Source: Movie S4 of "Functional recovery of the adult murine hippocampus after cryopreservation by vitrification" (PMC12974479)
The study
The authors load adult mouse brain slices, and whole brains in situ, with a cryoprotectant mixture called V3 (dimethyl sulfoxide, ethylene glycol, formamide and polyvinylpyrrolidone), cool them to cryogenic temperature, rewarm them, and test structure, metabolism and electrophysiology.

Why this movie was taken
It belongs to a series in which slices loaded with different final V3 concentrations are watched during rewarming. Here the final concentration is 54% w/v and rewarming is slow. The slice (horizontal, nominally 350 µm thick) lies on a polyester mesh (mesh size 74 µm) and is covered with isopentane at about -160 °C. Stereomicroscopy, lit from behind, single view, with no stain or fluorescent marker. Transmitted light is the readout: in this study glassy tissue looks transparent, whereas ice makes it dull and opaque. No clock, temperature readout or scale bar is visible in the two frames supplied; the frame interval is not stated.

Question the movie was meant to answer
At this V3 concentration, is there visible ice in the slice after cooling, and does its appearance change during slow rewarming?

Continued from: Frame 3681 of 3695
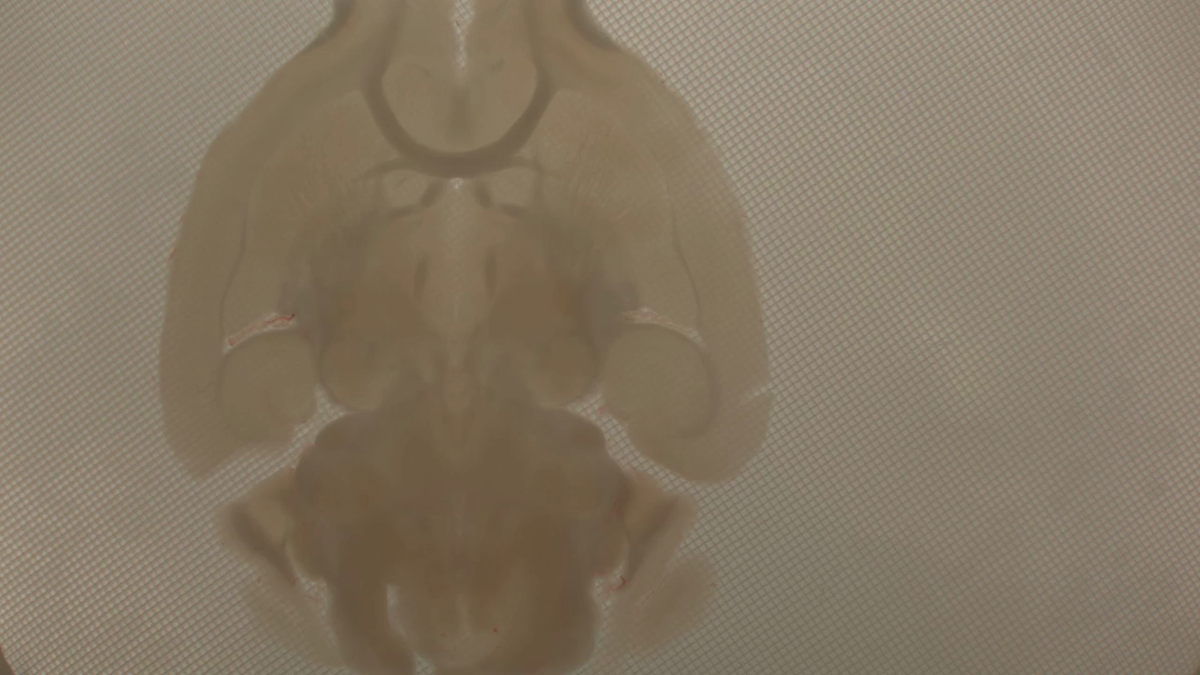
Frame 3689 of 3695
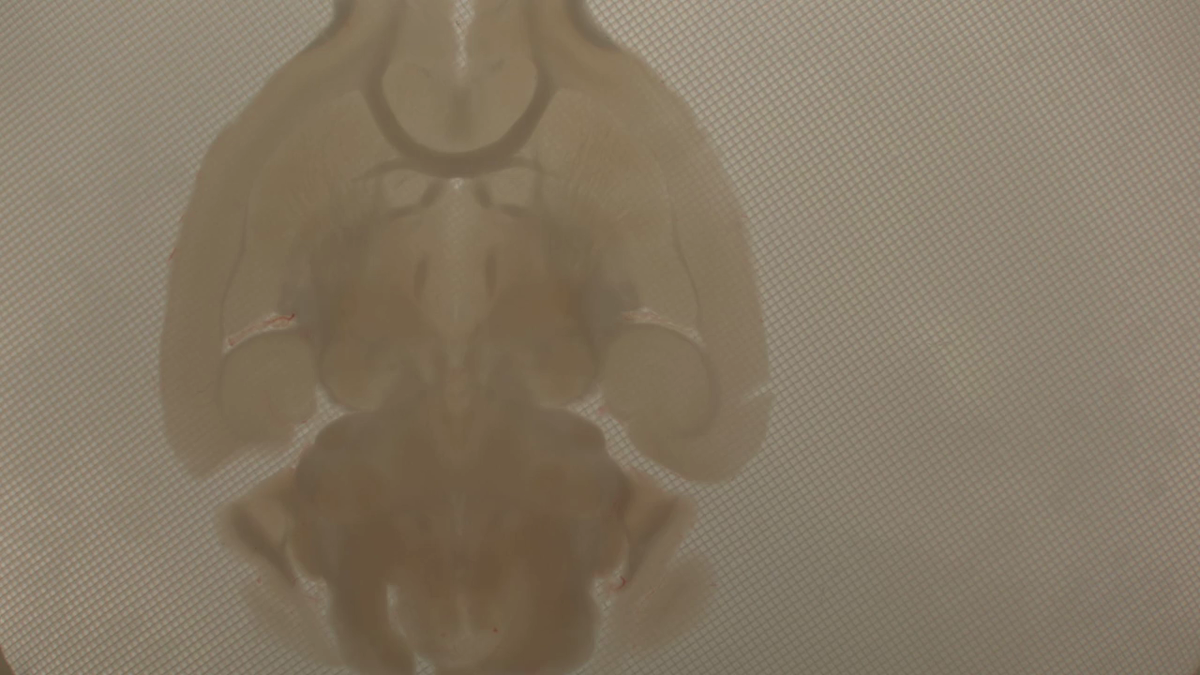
The slice shows no visible change over these few frames. The cortex, central brain and brainstem keep their tone, and the commissure, external capsule, ventricular slits and cortical nick stay in place. The only difference is faint, shifting shade over the bare mesh beside the cortex, which lies outside the tissue and probably comes from moving isopentane or haze.

This steadiness fits tissue whose ice has melted, leaving myelin, membranes and blood pigment to set the remaining contrast. So short an interval adds little to the levelling-off already seen. The mesh shows faintly through the cortex and midline but is still hidden beneath the central brain and brainstem, where dense tissue could also conceal a little fine ice.

The slice's dulling and later clearing remain the main evidence that 54% V3 did not prevent devitrification during slow rewarming. Whether its neurons and synapses survived needs structural and functional tests.

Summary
The adult mouse brain slice was loaded with V3, whose small molecules enter cells and hinder ice, while its polymer probably stays mostly outside them. Whether tissue water stays glassy or crystallizes depends on V3 concentration and on how long the warming tissue spends between glass transition and melting.

No slice is in view until about frame 113. By frame 137 one lateral cortex is smooth and clear, while the other hemisphere and central brain are duller, with flecks and rings. This holds to frame 353. From roughly frame 450 the flecked hemisphere, central brain and brainstem dull, and the smooth cortex follows about 100 frames later, which fits devitrification: small nuclei growing into light-scattering ice. The centre is darkest near frame 1370, the smooth cortex near 1600. Paling begins on the flecked side by 1913, includes both sides through 2281 and 2753, strengthens to 3217 and levels off near 3340, most plausibly as ice coarsens and then melts into V3. By 3681–3689 myelinated tracts are distinct and mesh shows faintly through cortex and midline. I see no gross cracking.

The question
The change during rewarming is clear: the slice dulls throughout (809, 1121), then pales (1913, 2281) and clears (3217, 3689), while the mesh on the open side stays visible. Ice growth followed by melting explains this best, so 54% V3 apparently does not prevent devitrification during slow rewarming.

Ice was probably also present after cooling, in part of the slice. Before dulling, the flecked lateral cortex passed about 11% less light than when finally clear; the smooth cortex passed the same. The study's 53% and 55% movies, described as partly crystallized on cooling and fully on rewarming, start with similar granular tissue; the 59% and 65% slices do not. Temperatures are not shown, and some early haze or frost cannot be excluded.

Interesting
1. The flecked hemisphere led both the dulling and the early paling, and the smooth cortex trailed in both. Ice left from cooling could seed earlier growth, but a warmer side would explain both leads. I am confident of the order, not the cause. Thermocouples, rotated slices and regional V3 measurements by Raman imaging could separate these.

2. Flecks and rings faded (about 430–530) just as their hemisphere began to dim. They are probably clear gaps between ice domains that closed as ice grew, rather than bubbles or residual solution. Confidence is moderate. Cryo-Raman or polarized-light imaging, with V3-loaded mesh lacking tissue as a control, could test this.

3. The outline widened by about 2% while the tissue dulled and stayed wider after clearing; the mesh scale grew by 0.5–1%, so the net change is small. The clefts and nick kept their shape. Finely dispersed ice with little net swelling would fit, but this says nothing about synapses or membranes. Freeze-substitution electron microscopy at peak dulling could locate the ice; recordings after V3 washout could test function.

